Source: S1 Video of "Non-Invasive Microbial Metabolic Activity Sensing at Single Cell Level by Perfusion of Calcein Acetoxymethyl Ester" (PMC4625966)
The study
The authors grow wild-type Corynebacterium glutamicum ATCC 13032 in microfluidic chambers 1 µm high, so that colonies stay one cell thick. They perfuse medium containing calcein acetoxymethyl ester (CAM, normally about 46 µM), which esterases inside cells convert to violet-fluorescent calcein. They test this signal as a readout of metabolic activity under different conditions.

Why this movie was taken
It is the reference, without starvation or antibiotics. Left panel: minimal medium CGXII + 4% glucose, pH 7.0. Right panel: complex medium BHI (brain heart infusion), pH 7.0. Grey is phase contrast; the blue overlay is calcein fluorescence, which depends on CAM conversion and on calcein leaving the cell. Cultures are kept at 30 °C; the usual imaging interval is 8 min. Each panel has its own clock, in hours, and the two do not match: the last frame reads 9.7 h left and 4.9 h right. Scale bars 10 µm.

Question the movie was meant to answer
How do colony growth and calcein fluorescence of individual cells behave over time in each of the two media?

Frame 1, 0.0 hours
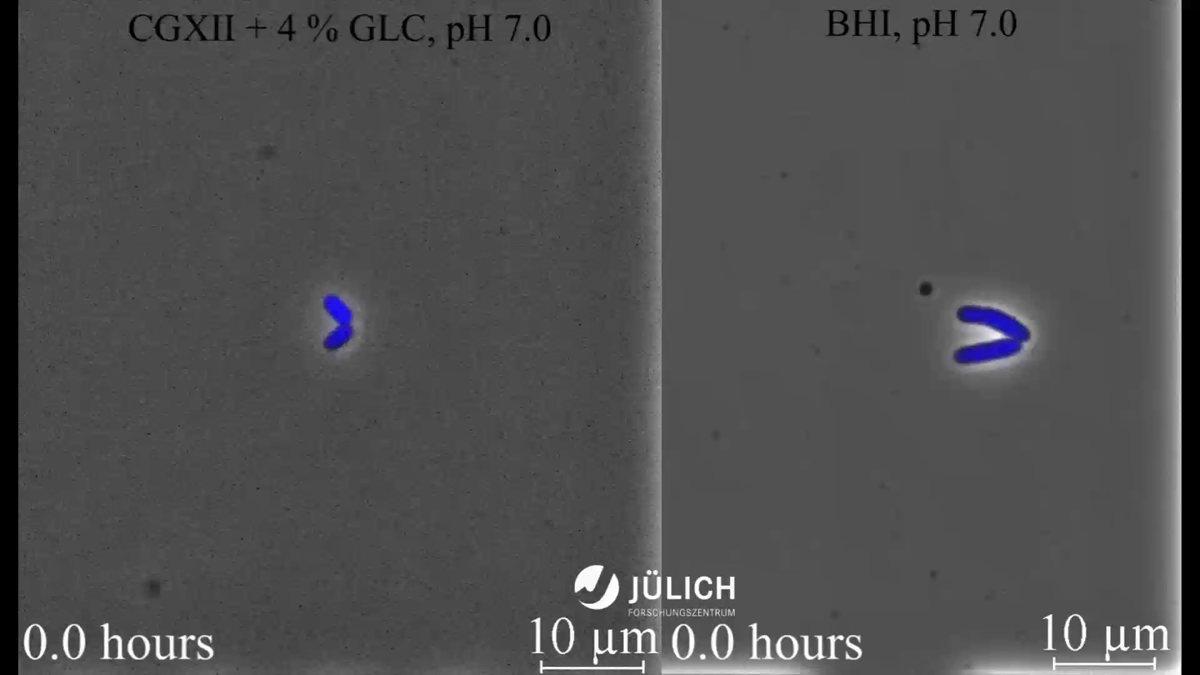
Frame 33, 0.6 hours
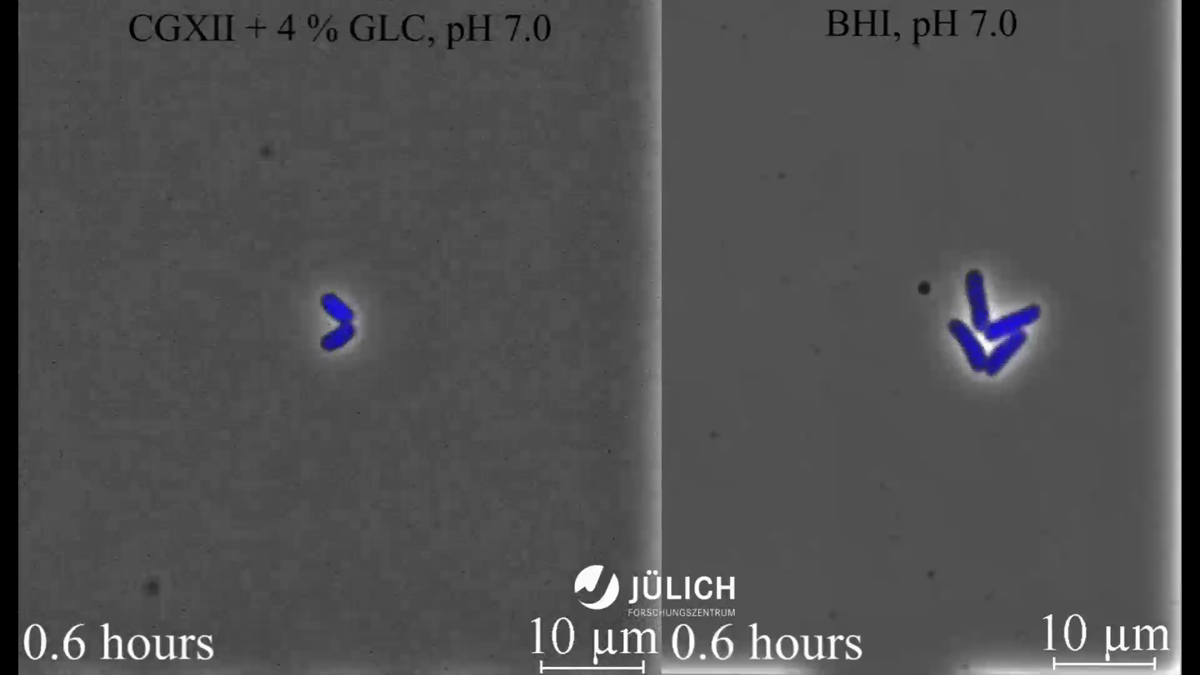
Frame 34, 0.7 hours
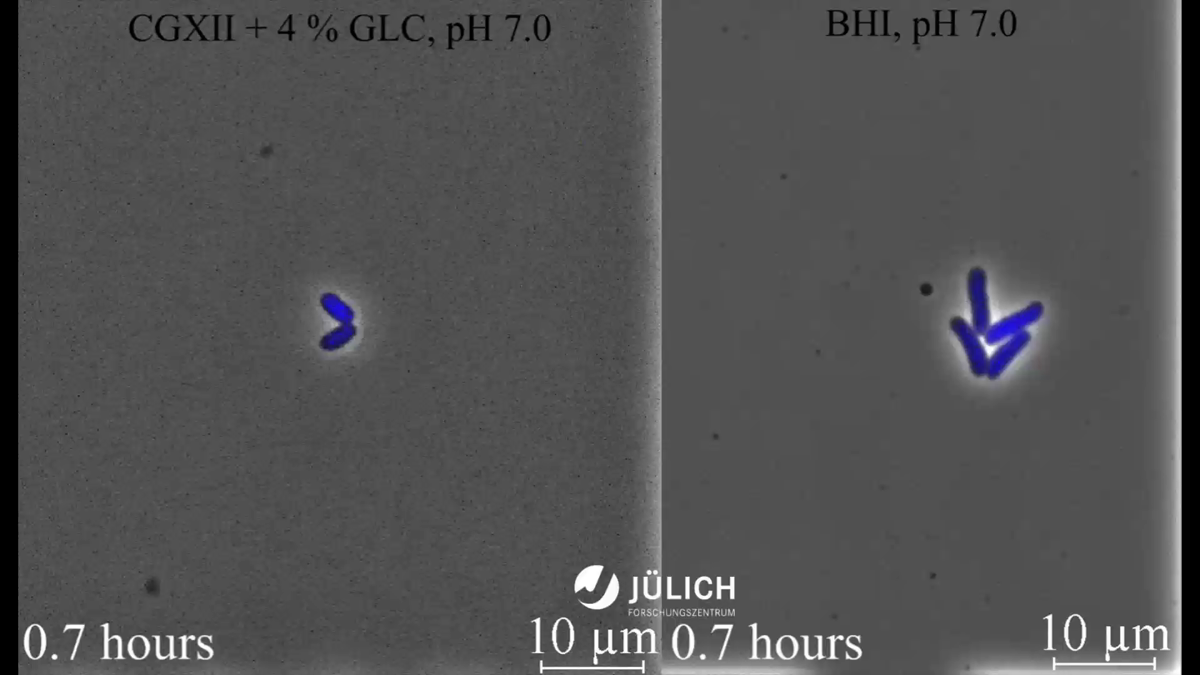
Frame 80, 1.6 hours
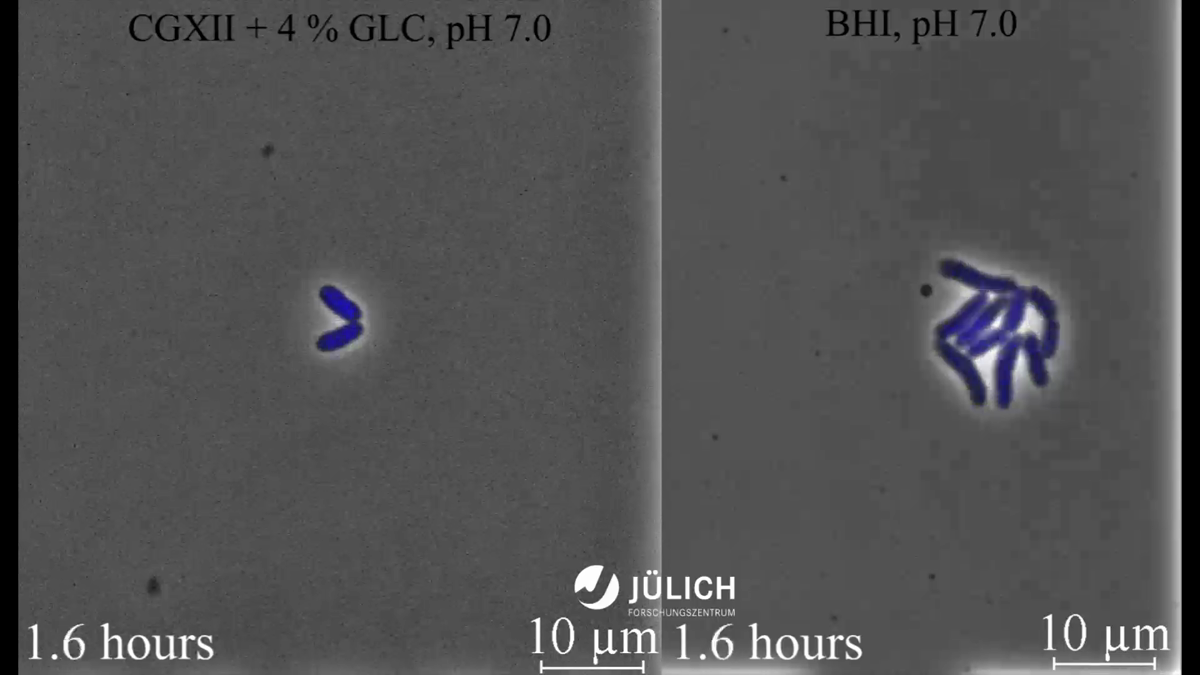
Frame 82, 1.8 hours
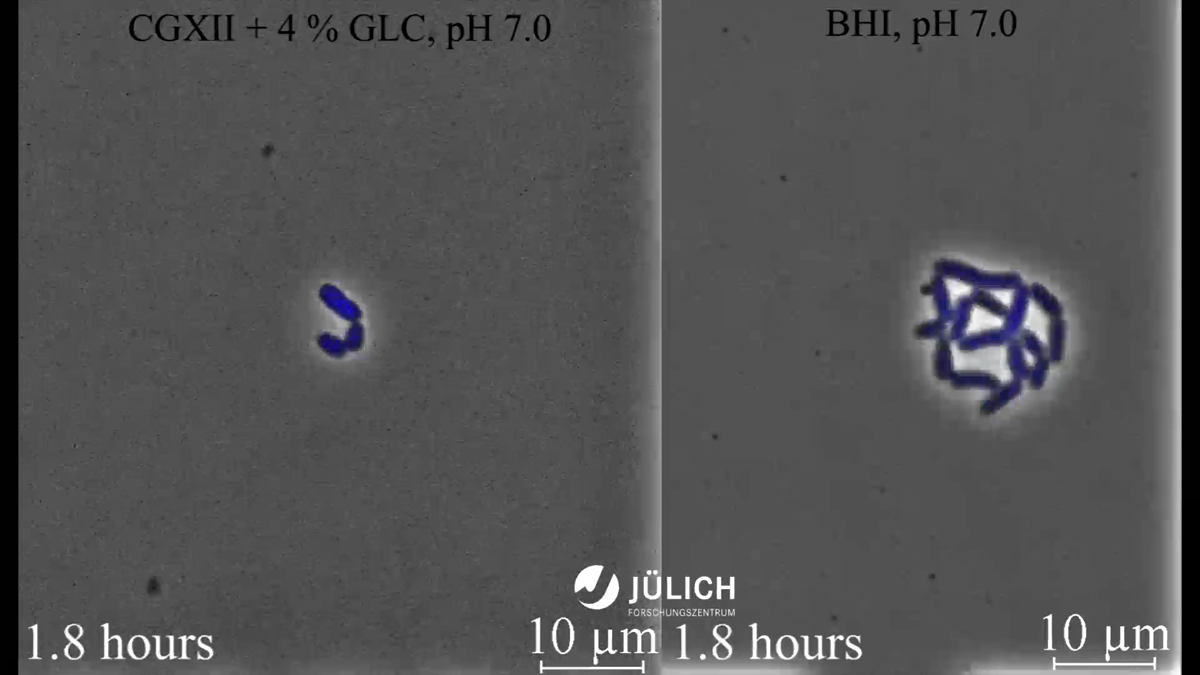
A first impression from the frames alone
Founders start bright and lose calcein faster than growth can dilute it. Seen: both glucose founders lose about 40% of their calcein by 0.8 h while their area grows only about 20% and neither divides. BHI founders also dim, though growth could explain most of that. Inference: cells may arrive from loading or preculture with weak calcein export, high esterase or high CAM uptake, and restore export or envelope barriers as growth resumes. The slow initial growth on glucose fits a shared adaptation. Bleaching or a falling CAM supply are rivals. The steep drop between frames 33 and 34 coincides with a change in compression texture, so only the slower trend counts.

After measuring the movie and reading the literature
Newly seeded bacteria start bright, then lose dye
Two bacteria newly placed in glucose medium in a growth chip lost about a quarter of their activity dye within 40 minutes, more than growth could dilute, and the paper already plots this early fall; its cause is untested.

The cause is untested: no movie here changes flow, dye supply, export or esterase at seeding. The observation itself holds. In the S1 glucose panel the codec refreshes the image fully about every 33 frames, so frames 1, 34 and 67 are the reliable ones. From 0 to 0.7 h the founder pair grows to about 1.2 times its area, mean calcein falls to about 0.62 and displayed total to about 0.72; dilution alone would leave the mean at 0.80-0.84. Both founders dim (2 of 2). The abrupt step at frame 34 is best read as the codec catching up.

Repeatability is mixed. Three of three other glucose movies lose some panel total (14-22%), but loss beyond measured growth is clear in only 2 of 3 glucose movies testable by phase (S1 and S5). In S11 dilution suffices at frame 35, and S6 could not be segmented. On BHI, 1 of 4 distinct colonies shows net loss (pH 7.4); S1 BHI total rises to 1.34.

Bleaching is too small, and the S1 glucose founders enlarge while dimming, so the authors' cell-size reason for BHI does not fit them. Recovery of export is possible, since calcein leaves cells in an energy-dependent way. I lean to a start-up or medium-exchange transient. Three of three mid-growth switches that kept glucose are followed by brightening and decline, and both BHI panels of Fig 10 rise and fall in the first hour. Several results go against this. The unswitched S1 BHI colony also brightens abruptly. S5 was rising before its jump. The first S6 switch loses only 7% of total before growing again. Fig 3B shows no overshoot in the first 20 min of loading, and Fig 4 no visible early fall. Phase halos change in the opposite sense to calcein, so optics or merge scaling may contribute.

The source paper already holds the observation. It states an early decline for BHI, and Figs 7A-C and 8A plot it on glucose, without comment in the passages read. The nearest other work opened, on growth-dependent efflux in Salmonella, concerns a different dye and does not predict bright founders. What this adds is only the dilution comparison in a few founders. Raw images, a flow-stop control, cells equilibrated with dye before seeding and an efflux inhibitor would decide. Low interest.

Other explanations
1. Export or envelope function recovering as growth resumes (about 0.2; may itself underlie the transient). For: calcein accumulates without carbon and falls on re-supply (Figs 4, 5, 7D); Fig 7A growth rises from about 0.32 to 0.5 per h as calcein falls. Against: cells came from matching precultures, exponential for BHI; Fig 10 shows a rise and fall in growing cells. Export, uptake and esterase were not separated.
2. Falling CAM supply or esterase activity (about 0.15). Untested; Fig 7 extracellular calcein reports export, not CAM.
3. Focus, display scaling or codec (about 0.1 as main cause). The phase halo brightens as calcein falls (120 to 148 by frame 34 in S1; all three other glucose movies) and dims as calcein jumps in S6 (123 to 103). Defocus should not raise a total (inference), and the authors' plotted fluorescence also falls.
4. Growth dilution. Insufficient in S1 glucose and S5; sufficient in S11 at frame 35 and for most of S1 BHI.
5. Smaller cells (authors' BHI reason). Does not fit S1 glucose, where founders enlarge while dimming.
6. Bleaching. Under 0.2% per snapshot, about 1% over six exposures.

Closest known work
PMC4625966 (source, opened): plots the early decline in both media; gives a cell-size reason for BHI only. What is left as new is only the dilution comparison on glucose.
PMC8510537 (opened at keyword passages): in Salmonella, efflux limits ethidium accumulation in growing cells and low permeability does so in stationary cells. Same theme; different organism and dye, and stationary cells accumulate little, which does not predict bright founders.
PMC5007472 (opened at keyword passages): same lab, organism and dye; growing cells moderate, low-metabolism cells bright. No start-up transient in the passages read.
PMC8517191 (opened at keyword passages): C. glutamicum lag after pH pulses on chip; no calcein in those passages.
PMC2001592 (search abstract only): energy-dependent fluorescein efflux in HeLa cells.

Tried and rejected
Codec step at 33-34: attributed to a keyframe refresh; the loss survives. Saturation would only hide loss. Blue-plus-phase mask replaced with phase-only masks. S6 phase mask failed, probably from the adjacent bead, so only panel totals were used. S2 pH 7.0 dropped as the same colony as S1 right. Movies 4, 7-10 and 12 not opened (limit of five). My earlier statement that the S6 total stays flat after its switch was corrected: it dips 7% and then rises; re-supply dips 14%. No calls remain for Fig 9 or new tests.

